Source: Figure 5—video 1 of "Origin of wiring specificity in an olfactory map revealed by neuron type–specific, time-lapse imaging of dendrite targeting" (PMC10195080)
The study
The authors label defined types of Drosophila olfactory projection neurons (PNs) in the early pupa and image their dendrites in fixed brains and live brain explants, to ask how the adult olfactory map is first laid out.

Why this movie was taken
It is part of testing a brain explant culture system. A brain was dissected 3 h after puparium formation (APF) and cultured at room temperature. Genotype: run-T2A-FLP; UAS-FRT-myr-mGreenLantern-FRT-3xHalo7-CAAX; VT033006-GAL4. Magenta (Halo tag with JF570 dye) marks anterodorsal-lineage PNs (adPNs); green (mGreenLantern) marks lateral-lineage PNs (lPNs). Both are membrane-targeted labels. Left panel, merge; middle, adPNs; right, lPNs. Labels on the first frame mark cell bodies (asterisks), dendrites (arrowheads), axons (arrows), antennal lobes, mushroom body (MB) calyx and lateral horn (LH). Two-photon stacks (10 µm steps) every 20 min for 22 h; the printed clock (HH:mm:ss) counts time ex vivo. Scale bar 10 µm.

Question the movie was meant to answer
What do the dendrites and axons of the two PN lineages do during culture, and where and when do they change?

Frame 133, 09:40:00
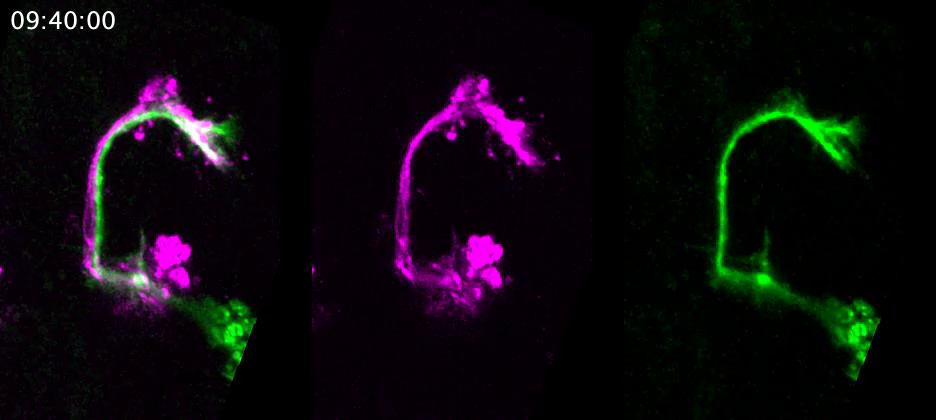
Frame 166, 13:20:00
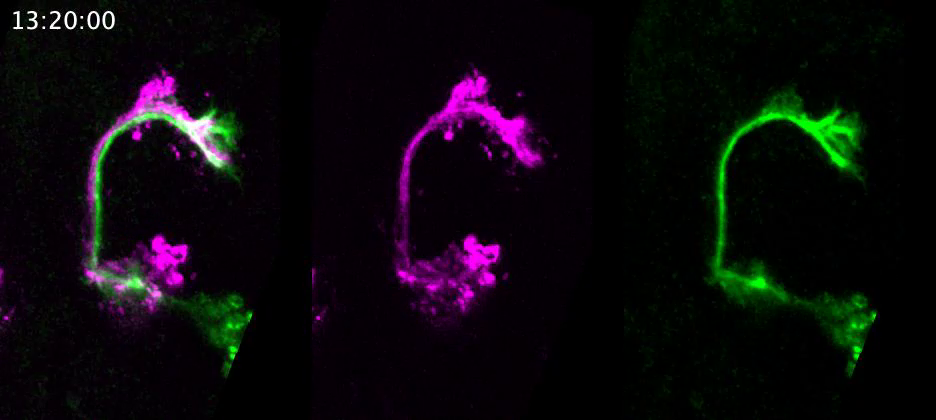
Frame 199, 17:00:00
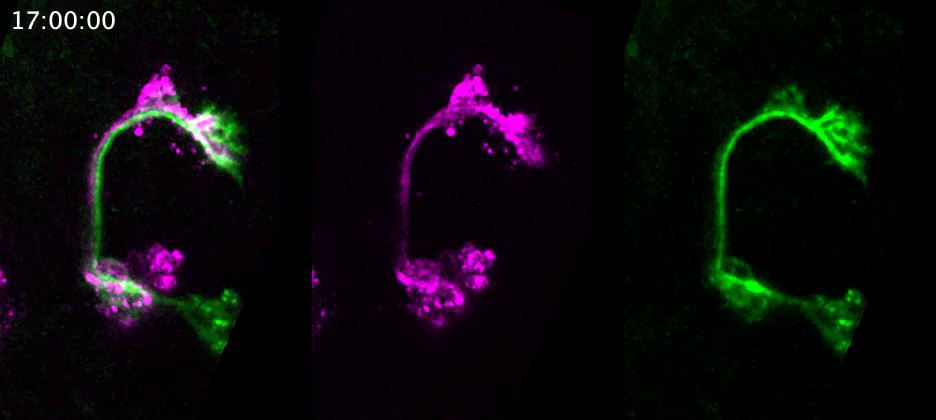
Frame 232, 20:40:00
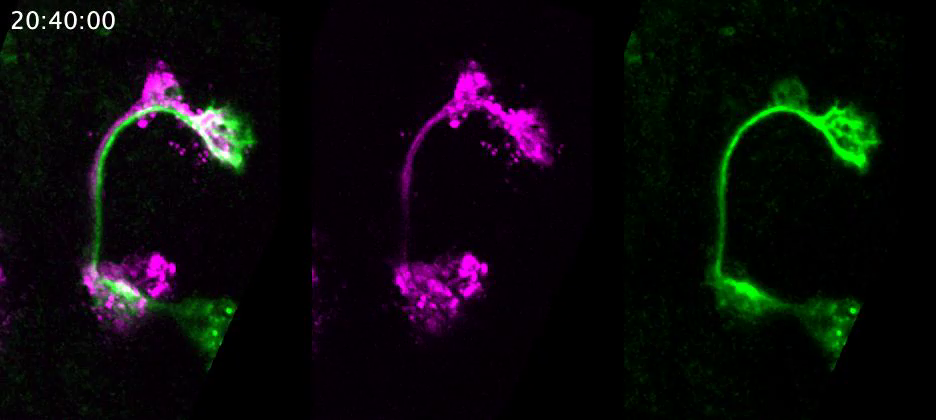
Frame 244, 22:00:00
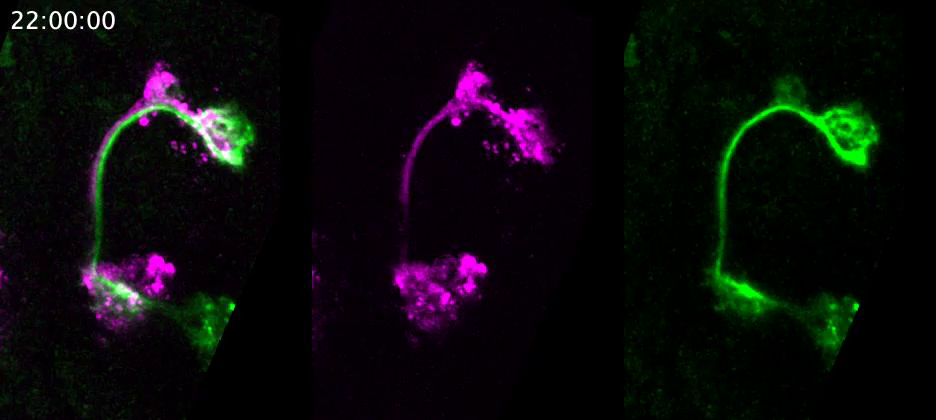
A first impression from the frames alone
AdPN axon regrowth starts hours after lPN arborisation and stays almost entirely inside the lPN arbor. Seen: the lPN ending forks from about 3:00 and widens steadily, while the adPN ending stays a narrow wedge until about 12:40. It then frays into a brush that remains inside the area the lPN arbor already holds. Known: embryonic-born PNs prune and re-extend, reportedly along larval-born neurites (PMC7870145). Inference: the lPN arbor may be a permissive scaffold that sets where, and perhaps when, adPN axons regrow. Alternatives are a shared target boundary, or two independent clocks responding to the same tissue cues. That a different lineage could provide the scaffold deserves testing.

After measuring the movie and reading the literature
Fly olfactory axon lineages arborise slightly out of step
In one cultured fly brain, axon endings of one olfactory neuron lineage spread in the lateral horn somewhat before those of a second lineage, but the reported long delay, and the impression that the second stays inside the first, depend largely on a fading label and a flattened image.

The tests the scaffold idea needs cannot be run here: lPNs are never removed, depth is lost in projections of 10 um stacks, embryonic-born and larval-born adPNs share one colour, and only one brain shows the lateral horn (0 of 3 other movies opened). What follows describes that one brain.

Both lineages spread in the lateral horn, and lPN endings lead. The lPN fan leaves baseline at 4.3-5.7 h and doubles by about 6 h. The adPN ending first shrinks over 0-3 h as larval material clears, then widens slowly. There is no adPN start at 12:40: a side lobe is visible by 8:40-10:20, and measured onset moves from 4.3 to 13.7 h with threshold. Across 18 threshold settings and four milestones the lPN lead is positive in 68 of 71 defined comparisons, but its size runs from -1.3 to 8.3 h. At the higher thresholds half-maximum is simultaneous or reversed, and at 130 adPN onset comes first.

Sizes are biased too. The adPN tract dims about six-fold, the lPN tract two-fold. The Halo dye was given once, for 30 min, and briefly washed, so later-made protein should be dark; that cause is inferred. With thresholds following tract brightness, the median lead falls to about 1.9 h and total areas nearly match (2710 v 2986 px).

Containment is real at fixed thresholds (93-97% from 12 h), but it is reversed in the first 3 h, when 94-100% of the lPN ending lies inside the adPN one. A smaller patch on a shared stump will look contained. Fine texture of the two labels after 15 h correlates at 0.04-0.24, below a synthetic 25% admixture (0.35-0.42); a value of 0.37 at 12-14 h leaves early contact open.

Figure 1-figure supplement 2 shows both lineages in fixed brains. At 6 h the lPN endings have spurs while adPNs form a wedge; at 12 h the adPN brush is as large as the lPN fan or larger and runs ventrally beyond it (one brain pictured per stage, by eye). This supports a lead in vivo and argues against confinement.

I conclude that a modest lPN lead into a common target is likely, and is already pictured, though not described, in the source paper. The scaffold idea echoes the published statement that embryonic-born PNs re-extend along larval-born neurites (PMC7870145); this movie adds no specific support for a cross-lineage guide. Removing lPNs, with a continuously fluorescent adPN label and fine z-steps, would decide it.

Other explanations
1. lPN arbor as a scaffold for adPN axons (about 6%). Not directly testable here.
For: newly gained adPN pixels near the old edge fall on earlier lPN territory more often than the available shell does (0.79 v 0.55; 0.74 v 0.51), though both arbors grow outward from a shared stump, which predicts the same. Texture correlation at 12-14 h is 0.37 (null sd 0.24), the highest value found.
Against: early on lPNs lie inside adPN territory, and new lPN pixels also fall slightly more on adPN territory than the shell does (0.10 v 0.08; 0.15 v 0.12). Texture correlation at 15-22 h is 0.24, 0.04, 0.17, below the 0.35-0.42 given by a synthetic 25% admixture of lPN texture, and same-channel values 40 min apart are 0.84-0.91. In the fixed 12 h brain pictured the adPN brush is as large as or larger than the lPN one and extends ventrally beyond it (by eye).

2. Lag wholly a labelling or threshold artefact (about 18%).
For: six-fold label loss; lead shrinks to a median of about 1.9 h, as low as 0, with scaling.
Against: in vivo 6 h panel.

3. Clearance of larval adPN terminals masks early adult growth (contributory, about 50%).
For: adPN area falls over 0-3 h, leaving a saturated wedge and debris.
Against: cannot explain the late spread.

4. Arbors at different depths: not testable in projections of 10 um stacks.

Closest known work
PMC10195080 (opened; source), nearest for the timing: same lineages and region at fixed stages. Left as new: only a measured time course in one explant, with large threshold uncertainty.
PMC7870145 (opened), nearest for the scaffold: states, citing Marin et al. 2005, that embryonic-born PNs prune and re-extend axons into the mushroom body and lateral horn following neurites of larval-born PNs. Left as new: only the untested idea that the lPN lineage is a guide. Marin et al. 2005 was not found in the searches and was not read.
PMC5993751 (opened): larval local interneurons prune and re-extend in the antennal lobe; disrupting them left PN dendrite targeting apparently unaffected. Different cells and neuropil.

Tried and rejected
Panel misregistration: rejected, 0 px.
Drift: corrected before measuring.
A discrete adPN start at 12:40: rejected; 4.3-13.7 h by threshold.
Containment as evidence of guidance: rejected; reversed early, weaker with scaled thresholds.
Branch-level co-localisation: tested against shifted nulls, then with synthetic mixtures as positive control. The test recovers a 25% admixture (0.35-0.42); observed late values lie below it. The 12-14 h window (0.37) was not covered by that control, so early contact is not excluded.
A fixed lag value: rejected; ranges from -1.3 to 8.3 h across settings.
Repeat in other movies: 0 of 3 show the lateral horn.

